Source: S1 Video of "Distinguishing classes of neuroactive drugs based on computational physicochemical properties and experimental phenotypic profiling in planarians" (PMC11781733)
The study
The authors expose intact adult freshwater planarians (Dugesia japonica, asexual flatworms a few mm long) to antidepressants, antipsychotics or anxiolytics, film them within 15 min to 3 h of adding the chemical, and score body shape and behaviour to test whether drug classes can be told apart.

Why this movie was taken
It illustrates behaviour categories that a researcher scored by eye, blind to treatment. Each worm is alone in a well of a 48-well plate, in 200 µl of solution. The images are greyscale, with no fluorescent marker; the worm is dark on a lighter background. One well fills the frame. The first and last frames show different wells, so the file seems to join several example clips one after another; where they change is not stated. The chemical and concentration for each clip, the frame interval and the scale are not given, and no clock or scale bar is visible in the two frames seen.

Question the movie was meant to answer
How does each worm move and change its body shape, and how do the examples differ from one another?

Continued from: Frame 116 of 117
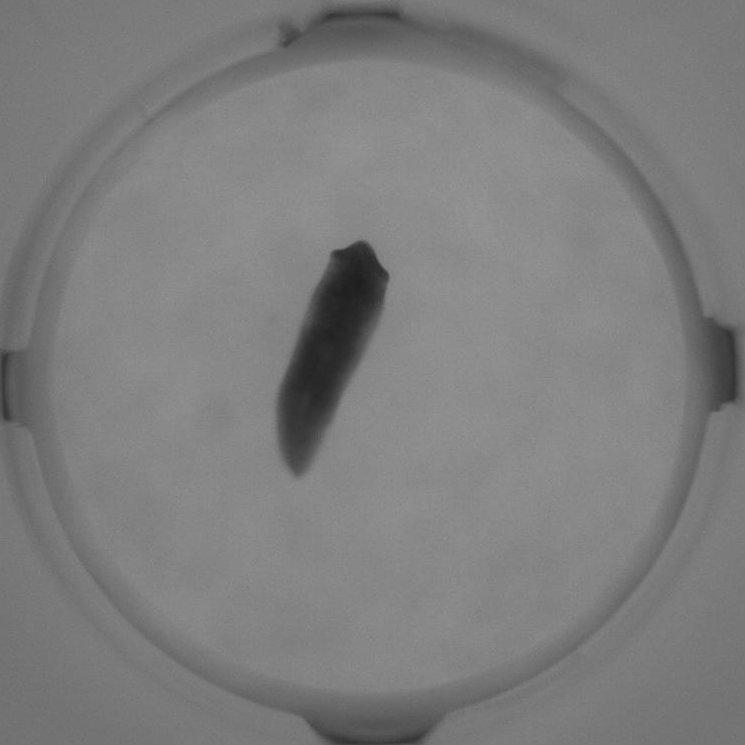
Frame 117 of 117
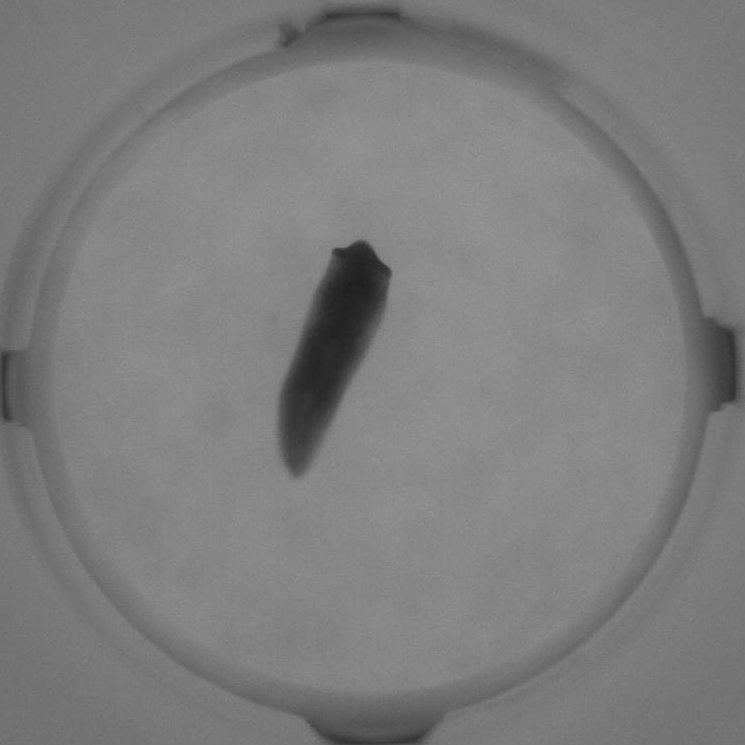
The planarian in 31.6 µM S-duloxetine barely changes in this single-frame step. Its tail tip and the front of its head stay in place and its length holds, while the auricle corners look only marginally sharper, too small a difference to call a new movement. The head is still blunt with its auricles flared, so muscle tone is holding that shape for the moment, and no glide follows the last re-extension.

The clip ends here, so recovery or another contraction cannot be judged. Across the examples, the solvent control coupled steady travel to near-constant length, the 10 µM worm travelled while bending, twisting and reshaping, and this one nodded and reshaped with almost no travel. That fits muscle activity persisting while ciliary propulsion or grip becomes less effective, but cilia were never resolved, and single worms cannot separate dose from individual variation.

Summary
A planarian's shape reflects which body-wall muscles its nervous system is contracting. Its normal glide is known to come from ventral cilia beating against mucus, with muscle steering. The first worm, a normal-gliding example in 0.5% DMSO solvent (title card at 1–9; frames 10–39), glided at near-constant length with its head flat. It turned along the wall, then slowed briefly and steered inward, its rear passing through bends begun at the head. The second worm, in 10 µM S-duloxetine (card at 40; frames 49–78), covered about as much distance but kept changing shape. It shortened by about 40% (49–62), then twice re-extended and shortened again, by up to about a third, with bends and probable twisting about its long axis. The third, in 31.6 µM (card at 79; frames 88–117), ended less than a quarter of a body length from its start while it nodded its head, lengthened, contracted and hooked or curled its tail. Muscle clearly remained active in both exposed worms. Ciliary thrust or grip probably became less effective in the third. Duloxetine might act through monoamine signalling, but irritation or other targets could do the same.

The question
The movie largely answers this. It shows three patterns: steady gliding with steering in solvent alone (10–39), travel with irregular shortening, reaching and twisting (49–78), and nodding and reshaping almost in place (88–117). Both exposed worms were scored hyperactive, yet over equal numbers of frames the second travelled no farther than the control, and the third moved only about a tenth as far. Their hyperactivity showed as restless changes of shape and orientation, and neither performed clear, rhythmic scrunching. The movie cannot establish a drug or dose effect, because each condition is one chosen example. No frame interval is stated, and the control's steps alternate roughly two to one in size, so frames are probably unevenly spaced and speeds or rhythms are only approximate. Wall contact and twisting complicate the second worm's outline.

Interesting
1. The third worm reshapes without travelling, and both ends move inward as it shortens (110–114). Muscle activity may have become uncoupled from ciliary thrust or from adhesion. The lack of progress is clear; the cause is uncertain. Imaging ventral cilia and mucus, and measuring adhesion across doses with vehicle controls, would separate these.

2. The control's bends stay nearly fixed in the well while its body passes through them (18–39). Contraction may be handed tailward along the nerve cords, or a flexible body may follow passively. The pattern is fairly clear, the mechanism open. Muscle calcium imaging, if feasible, or tracking after nerve-cord cuts could test it.

3. The third worm's head switches repeatedly between flat with eyecups showing (91–92, 97, 102, 105, 109, 113) and dark and blunt with auricles flared (100–101, 106–107, 111–112, 115–117). The control's head never does this. It could be an aversive response, loss of head adhesion, or unstable muscle tone in the neck. The alternation is clear; whether the head lifts or contracts is not. Side-view filming, drug washout, and comparison with known irritants and a serotonin-receptor blocker would help.

